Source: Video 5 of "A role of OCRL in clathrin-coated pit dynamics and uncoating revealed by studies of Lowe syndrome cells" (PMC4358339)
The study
The authors use skin fibroblasts from a patient with Lowe syndrome, an X-linked disease caused by mutations in OCRL, and from a control subject. OCRL is an inositol 5-phosphatase that acts on the membrane lipids PI(4,5)P2 and PI(3,4,5)P3; the patient cells lack the protein. They ask what OCRL does in membrane traffic and in the organization of actin.

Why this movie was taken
It compares actin in living cells with and without OCRL. Left panel, labelled Control: a control fibroblast. Right panel, labelled Patient: a Lowe syndrome fibroblast. Both are transfected with mCherry-CH-Utrophin, a probe that binds filamentous actin. It is the only marker shown, in greyscale with inverted contrast, so darker means more signal. No drug is mentioned. Live fluorescence imaging, probably spinning disk confocal. The printed clock, read as min:s, runs from 00:00 to 03:40 over 56 frames, about 4 s apart. Each panel has a scale bar; its length is not given for the movie.

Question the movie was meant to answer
How is filamentous actin arranged in control and patient fibroblasts, and how do actin structures in each change or move over time?

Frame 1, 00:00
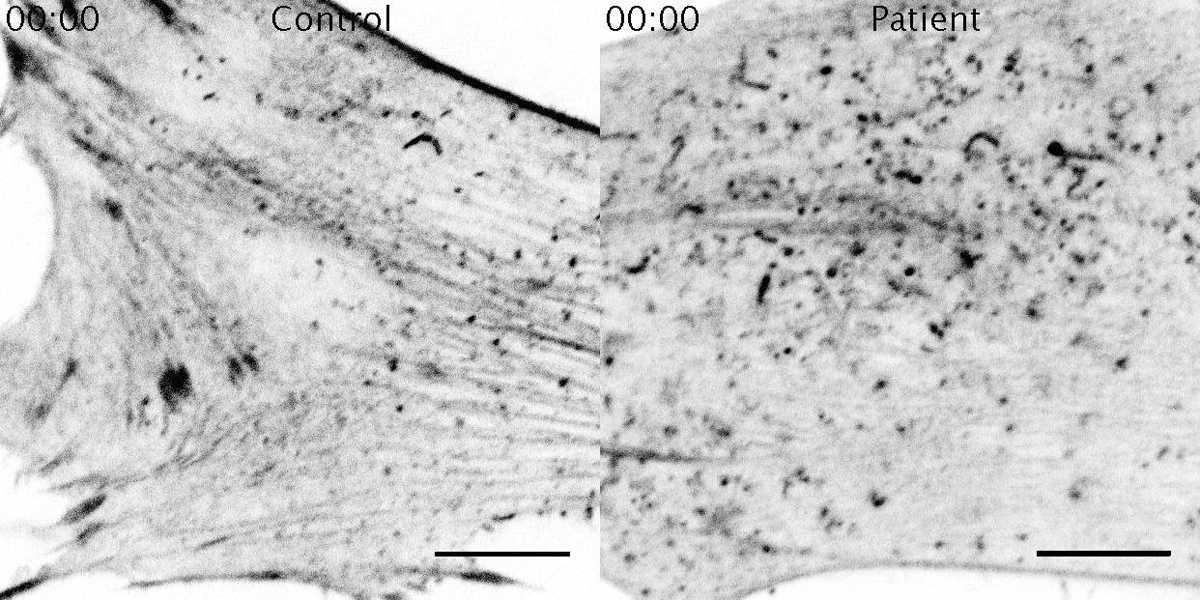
Fibroblasts build actin filaments into different machines: contractile stress fibres anchored at adhesions, a cortical network under the plasma membrane, and small branched patches that help bend, cut and move membrane during endocytosis. PI(4,5)P2 helps decide where filaments form, because it recruits and activates nucleation-promoting factors such as N-WASP, which switch on Arp2/3. OCRL normally removes this lipid from clathrin-coated vesicles and endosomes as they leave the surface, so its loss could leave internal membranes able to keep nucleating actin. The utrophin probe reports where filaments are, and the time series will show whether they turn over or move.

At the start, the control cell invests most of its visible F-actin in long parallel stress fibres, thick edge bundles and dense patches, probably at adhesions, with scattered puncta and one bent rod. The patient cell has fewer and fainter fibres and is crowded with actin foci, alongside short rods and curved filaments. One large focus trails a thin tail, resembling the actin comets that drive vesicles or pathogens in other cells. Whether it is propelled cannot be judged from one frame, and no membrane marker shows that the foci sit on vesicles. With one cell each, differences in spreading or focal plane could also contribute.

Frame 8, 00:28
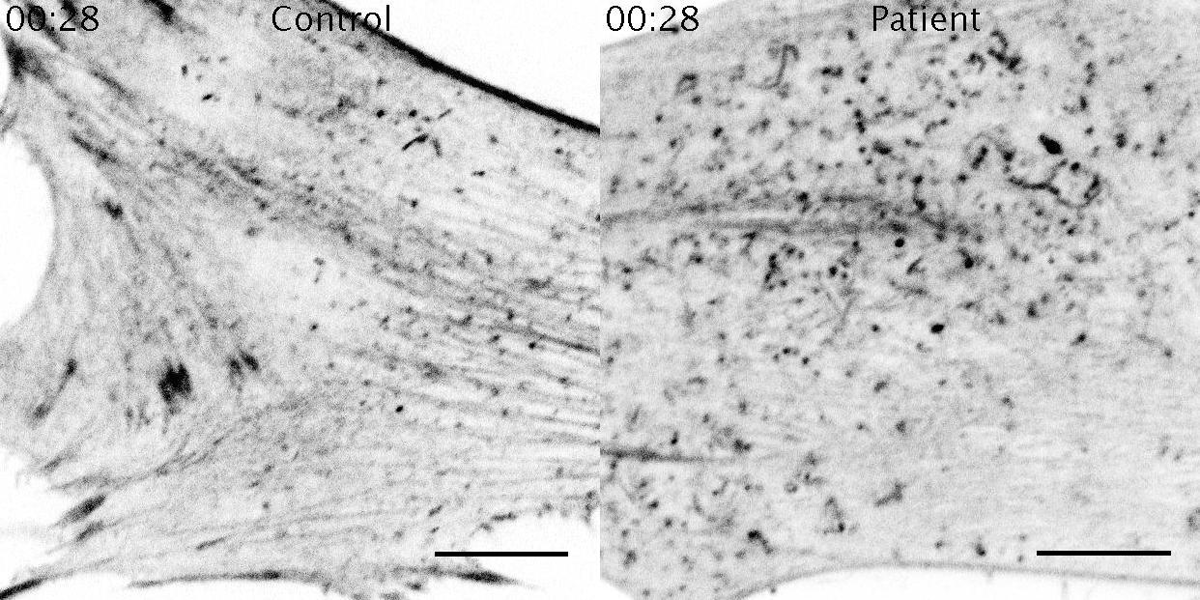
The patient cell is rebuilding its small actin structures within seconds, and some behave like comets. A hooked filament near the large focus gains a dense segment at one end by 00:16. By 00:28 this has advanced along a winding path while the original arc fades. New polymer at the front and disassembly behind would explain this, probably Arp2/3-driven growth pushing a membrane too small or unlabelled to see; successive nucleation along a membrane tubule could look similar. A second dense segment curves round from the beads below the large focus, and its track meets the first. Another hook, near the upper edge, also lengthens and bends, while a thick rod thins and breaks into fragments.

The large focus loses its tail by about 00:16, then puts out a short stub on the opposite side by 00:28. Assembly there has probably restarted in a new direction from a focus that is otherwise in place.

In the control cell, stress fibres and adhesion-like patches hold position, as expected for cross-linked bundles under tension. Its bent rod thins in place, showing that small actin structures turn over there too, but without comparable travel.

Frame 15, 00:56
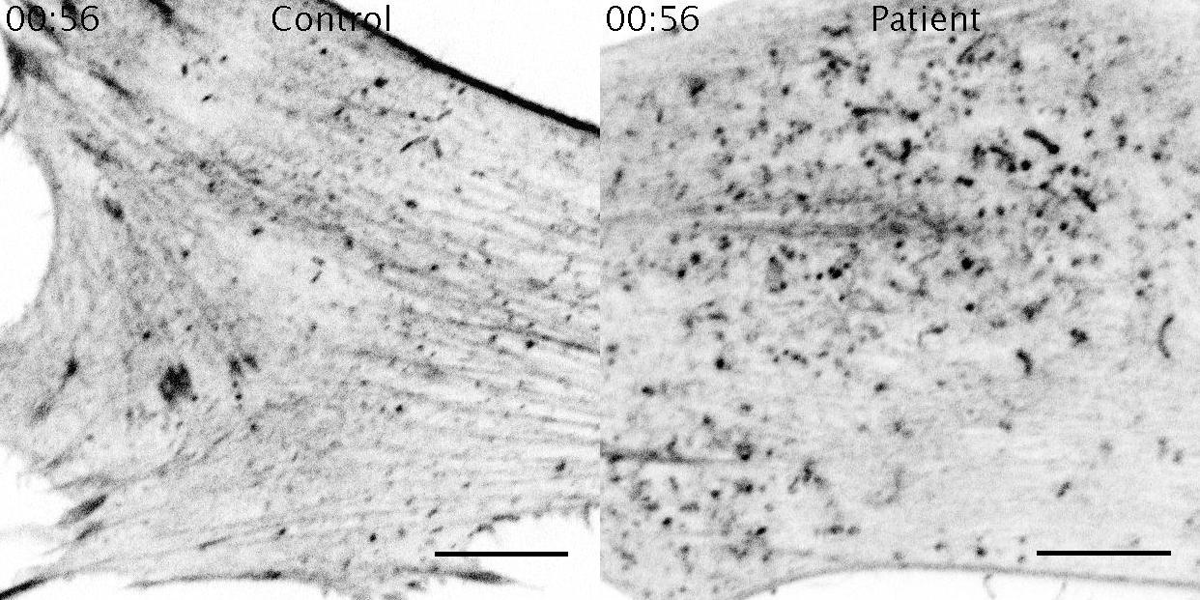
The patient cell keeps turning its small actin structures over, and comet fronts outlive the filaments they leave behind. The dense front of the winding track runs along the bottom of the loop by about 00:40. The loop then breaks into short pieces, while a compact rod emerges from its far side at 00:48 to 00:56, probably the same front moving on, as older filaments are disassembled, perhaps by cofilin. The two tracks meet here, so the front's identity is not certain.

The large focus sends a rod away from its former tail, to about a quarter of a scale bar by 00:56. The free end advances while the dense origin stays put, so growth has launched from a stationary focus. The hook near the upper edge fades, and an isolated dense focus spreads into a thin filament after 00:44. New curved rods appear from about 00:48 in the fibre-poor region and lengthen within 4 to 8 s, though some could be rising into focus.

At the lower cell edge, an actin spot appears just outside the cortex at 00:32 and lengthens into a thin curved process by 00:56. A comet pushing out the plasma membrane would do this; so would a filopodium.

In the control cell, fibres and adhesion-like patches persist while puncta come and go. The bent rod thins further until about 00:40, and no comparable rods extend.

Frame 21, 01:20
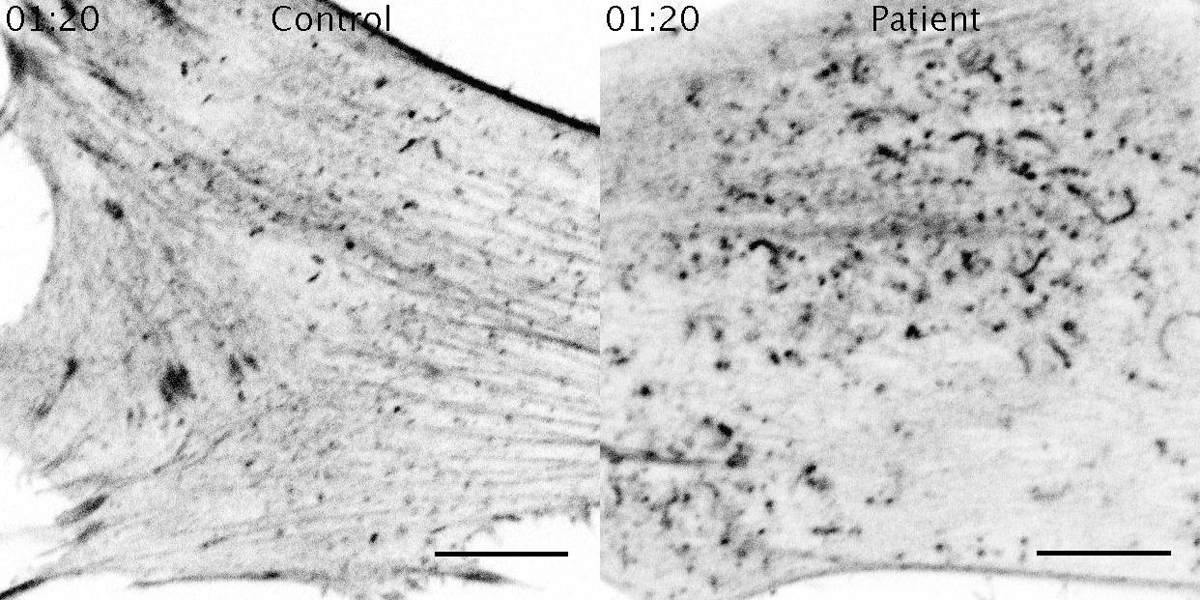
The patient cell now gives its clearest case of comet-like growth. The compact rod that emerged from the loop lengthens steadily from 01:00, turns sharply at about 01:08 and curls back by 01:20, its tip covering roughly 0.4 of a scale bar in 20 s. The corner stays put while the tip moves on, so filaments are added at the front and left behind rather than the whole rod sliding. Arp2/3-driven polymerization on a moving vesicle would probably do this, although nucleation spreading along a bent tubule still fits.

Disassembly runs alongside and starts at the older end. The rod launched from the large focus loses that dense origin from about 01:04, while its far end stays denser as it bends into an arc. The curved rod toward the cell's side first extends round a half circle, by 01:08, and then fades. New curved rods appear below the stress fibre by 01:12 to 01:20, and a new dense focus forms at 01:08 at the end of a thin remnant filament and grows, so nucleation remains active at many sites.

In the control cell, stress fibres and adhesion-like patches hold. The bent rod regains density, mainly in one arm, between about 01:04 and 01:20, indicating local repolymerization without sustained travel.

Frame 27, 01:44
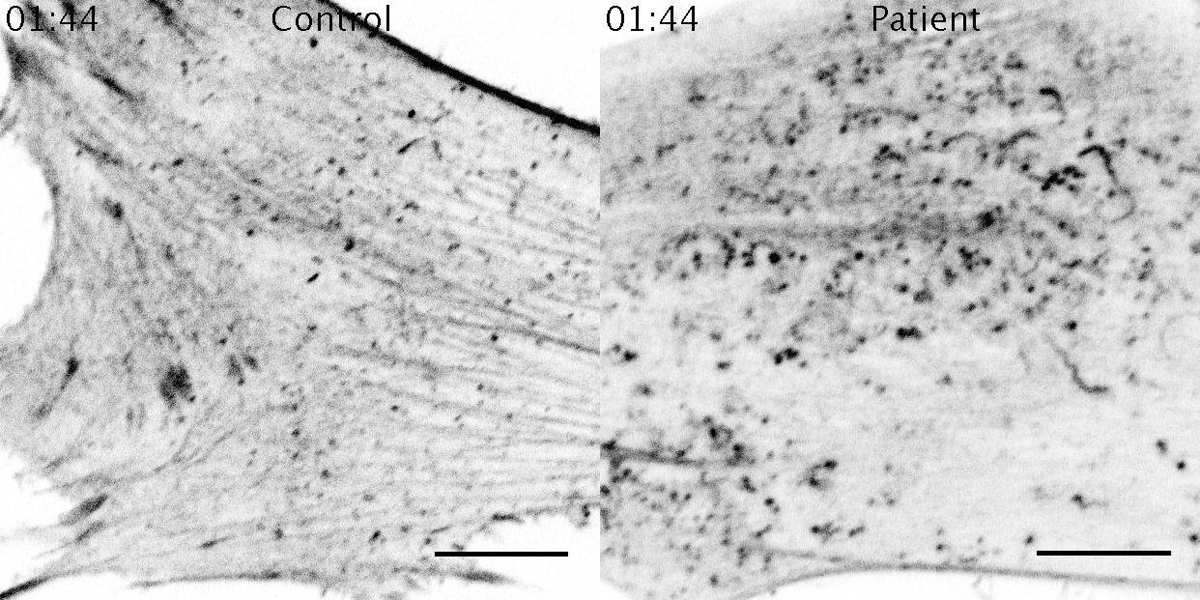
The patient cell sustains comet growth for tens of seconds, with assembly at a moving front and disassembly in the order the actin was laid down. The curled comet beside the dense cluster keeps going: its dense tip turns back past the earlier corner from 01:28, then bends again toward the cluster by 01:44, while its first leg dissolves and the bend behind it thins. A second rod, below the stress fibre, extends into the fibre-poor region by about 0.4 of a scale bar and turns sideways as its rear fades. A third appears near the upper cluster at about 01:36 and has hooked by 01:44.

This dense-front, fading-rear polarity favours a moving nucleator, probably Arp2/3-driven on a vesicle, over a whole tubule becoming coated, though no membrane is labelled. Elsewhere, a curved rod thins to a faint wavy line, so comets have limited lifetimes. The thin process outside the lower edge bends into a loop by 01:32, more like a wandering comet in a membrane sleeve than a straight filopodium.

The control cell's fibres and adhesion-like patches stay in place, though its largest patch is slightly weaker. Its bent rod and puncta vary in density without comparable travel.

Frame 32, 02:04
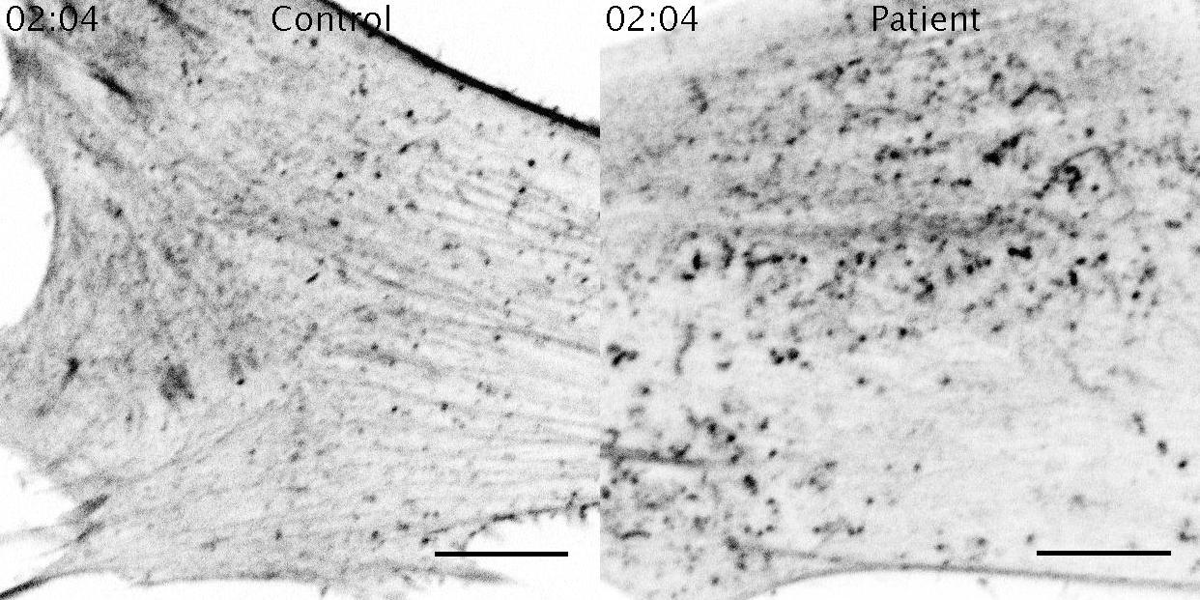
The patient cell's comets now show both fates: growth while the front keeps nucleating, and dissolution once it stops. The comet beside the dense cluster drives its front back through the cluster and out the other side by about 02:00, leaving its earlier legs progressively thinner. The hook near the upper cluster also advances, then turns sharply by 01:56, so its track becomes a zigzag. By contrast, the rod in the fibre-poor region stops extending, loses its dense tip and fades to a faint wavy trace, probably because Arp2/3 activation ended while disassembly continued.

Fresh assembly replaces it. A focus below the stress fibre appears at about 01:52 and elongates into a short rod, another rod lengthens in the fibre-poor area, and a curved filament gains a dense end. A dense focus on the stress fibre disperses meanwhile, though it may have left focus.

In the control cell, the largest patch, the lower-edge adhesion and many fibres dim together, while a patch near the opposite edge strengthens and the thick edge bundle is unchanged. Such a coordinated step fits a shift in focal plane at least as well as adhesion disassembly; uniform bleaching fits less well. Its short rods do not travel.

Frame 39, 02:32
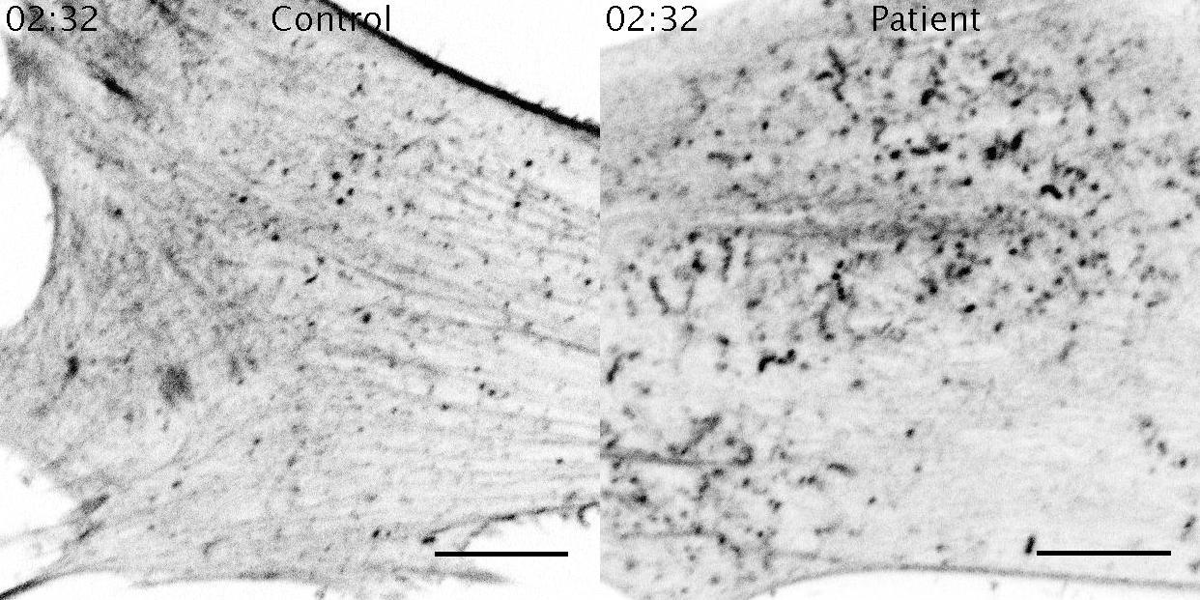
The patient cell now shows where comets come from: foci that had stayed put can start to polymerize in one direction. Just below the upper stress fibre, a focus sends out a rod from about 02:08. By 02:24 the rod has hooked sharply, and by 02:32 it forms a V whose newer arm is denser while the first thins. In reconstituted systems, a stalled actin cloud can break symmetry and push its cargo away; something similar probably happens here, with Arp2/3 active on a small membrane. Spreading of nucleation along a tubule remains possible.

Other launches follow. A short rod at 02:16 becomes a bent track by 02:24, then thins behind; a cluster of foci joins into a growing rod; and an arc near the lower stress fibre curls and fades. Meanwhile the zigzag and the curled comet's remaining arc break up.

In the control cell, the dimmed patches and fibres stay in place with little further loss and the bent rod fades. Puncta fluctuate, but none visibly launches a comparable rod.

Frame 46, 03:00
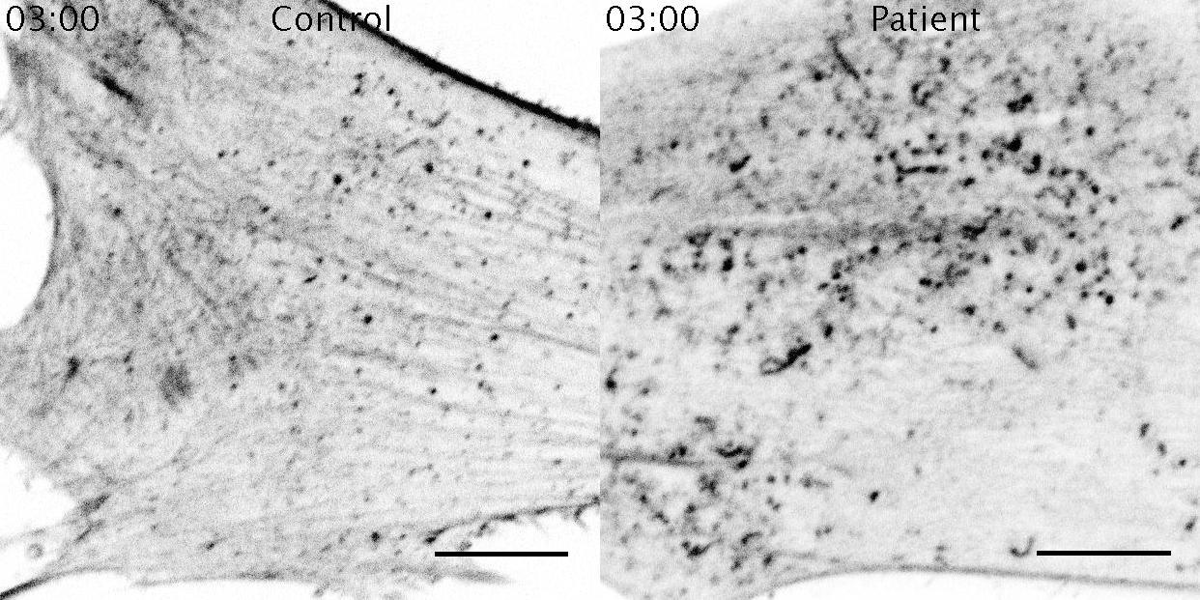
The patient cell's comets steer freely: polymerization keeps pushing the front forward, but its direction is loosely held. At the margin of the fibre-poor region, a wavy rod hooks at 02:36, closes into a loop by 02:48 and then drives a dense front back past its starting side by 03:00, while the loop thins. Near the upper cluster, another comet grows downward until 02:40, turns almost at a right angle, and extends sideways to about a third of a scale bar. Such turns would be expected if a few branched filaments push a small vesicle off-centre; they fit motor transport along a fairly straight microtubule less well, though a coiled tubule remains possible.

Lifetimes stay short. A rod below the stress fibre becomes dense by 02:36, advances until about 02:48 and is a faint streak by 03:00. A curved comet beside the dense cluster extends into a zigzag by 02:44, then thins. The V-shaped comet has stopped: its tip hardly moves, its first arm dissolves and the newer arm breaks up.

The control cell's dimmed fibres and adhesion-like patches stay in place; its puncta fluctuate without growing comparable tails.

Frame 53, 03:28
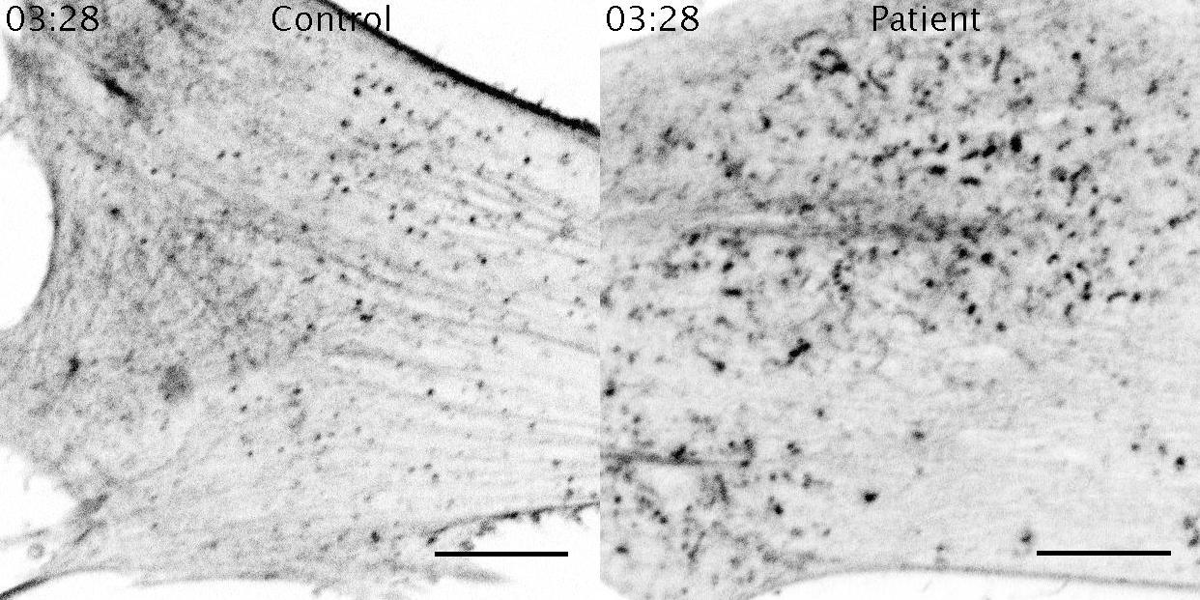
The patient cell's comets stall and are stripped back to their nucleating ends: assembly persists at the dense front while older filaments are lost behind. The sideways comet near the upper cluster stops advancing; from 03:12 its rear dissolves, leaving only a compact focus at the former tip by 03:28. The looping comet at the fibre-poor margin does likewise, its loop fading while its dense front stays almost in place. Arp2/3 probably keeps making short-lived actin at these sites without moving them, so a focus can be a paused comet as well as a launch point.

Elsewhere growth continues. Below the stress fibre, a short rod at 03:04 extends into an arc that reaches the site of an existing focus by 03:08 to 03:12. The rod then fades while that focus becomes dense, either because the front has stopped there or because the focus renews its own actin. The rod near the upper edge extends, hooks and curls into a tangled loop by 03:24.

The control cell's fibres and adhesion-like patches keep their places while dimming slowly; its puncta fluctuate without comparable tails.

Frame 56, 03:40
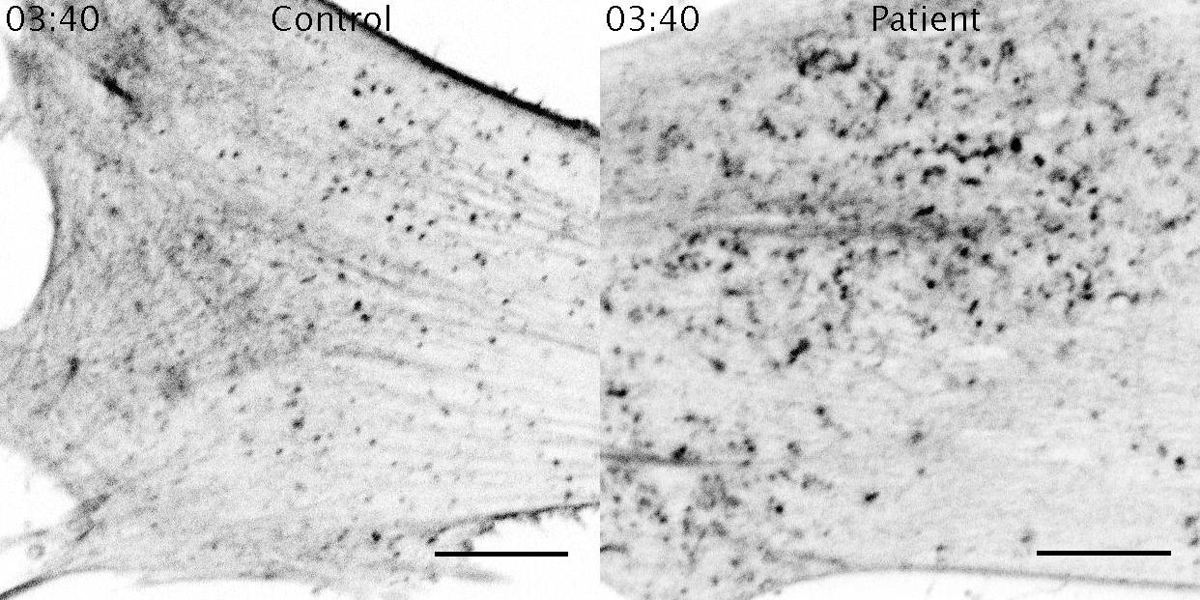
The patient cell is still igniting new actin as the movie ends, so comet formation is a steady state and not a passing burst. On the upper stress fibre, a faint spot becomes a dense short rod by 03:36 and lengthens slightly by 03:40. Above the fibre, a new focus strengthens beside a larger one that stays put at the end of a row. In that row, separate rods become a continuous wavy line by 03:36, from comet growth or from nucleation along a shared membrane. Near the upper edge, a thin filament gains a dense end that turns back by 03:40, while the tangled loop reshapes. The stalled front at the fibre-poor margin keeps its actin as its old loop fades further.

The control cell's remaining fibres and dim patches stay in place and its puncta only fluctuate. Across this pair, losing OCRL accompanies abundant comets. Other work on OCRL-deficient cells attributes comets to PI(4,5)P2 persisting together with PI(3)P on endocytic membranes, which recruits SNX9 and activates N-WASP and Arp2/3 [PMC5674896]. That probably applies here, but lipid, membrane and nucleators remain unseen.

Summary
Fibroblasts divide F-actin between contractile stress fibres and small assemblies that turn over quickly. The control cell keeps most of its visible actin in parallel fibres, edge bundles and adhesion-like patches. Its puncta fluctuate, and its one bent rod thins until about 00:40, partly recovers by 01:20, then fades without travelling. Patches and fibres stay in place, but many dim, most abruptly between 01:44 and 02:04.

The patient cell has fewer visible fibres and abundant foci, some of which launch comets. Filaments are added at a dense front while the older rear dissolves, as in the hook at 00:16–00:28, the curling comet at 01:00–02:04 and the looping one at 02:36–03:00. The first two are probably one comet, followed for about two minutes. Fronts turn, stall and fade, while new rods keep appearing until 03:40. Excess PI(4,5)P2, together with PI(3)P and SNX9, probably sustains N-WASP and Arp2/3 activity on endocytic membranes [PMC5674896], but this movie labels only F-actin.

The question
The movie answers the descriptive question clearly for these two cells. Control actin is mainly long fibres with scattered puncta (00:00, 03:40). Patient actin is dominated by foci, short rods and curved tails (00:00, 00:56, 02:04). The cells differ more in behaviour than in number of puncta: prominent spots are about 1.5 times as numerous in the patient field, but large patches of new actin appear about nine times per 8 s there and almost never in the control. Patient rods extend, bend and dissolve within seconds to tens of seconds, seen best at 01:00–01:20, 02:08–02:32 and 02:36–03:00.

It answers only partly what this says about OCRL. There is one cell per condition, without rescue, and spreading, focal plane and probe expression may differ. Without a membrane marker, the movie cannot show that vesicles are propelled; companion movies of patient cells place SNX9 and inactive OCRL at comet tips.

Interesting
First, comet fronts turn sharply, loop and stall while remaining dense (02:36–03:28), and the large focus at 00:00 loses one tail before launching a rod the other way (00:20–00:56). Nucleation may continue without productive force, perhaps because the cargo is tethered or pushed off-centre. I am fairly confident of the paths, less so of the cause. Imaging endosome markers with N-WASP, then inhibiting Arp2/3, would separate vesicle propulsion from nucleation along a tubule.

Second, patient foci crowd around the upper stress fibre, about four times as densely as in the fibre-poor region, throughout the movie. Endosomes may gather there, or cell thickness may bring more into focus. Confidence is moderate; z-stacks with membrane and microtubule markers would test it.

Third, a thin actin process emerges from the patient cell's lower edge at 00:32 and loops by 01:32. A comet may be pushing out the plasma membrane, as a companion movie reports; a filopodium is the alternative. Confidence is low to moderate; a membrane marker would decide.

Fourth, the control cell's largest patch dims while another patch strengthens, its thick edge bundle is unchanged and spikes become evident along its edges (01:44–03:40). Focus drift could explain this, as could local loss of tension; uniform bleaching fits less well. Confidence is low; paxillin imaging with z-stacks would help.

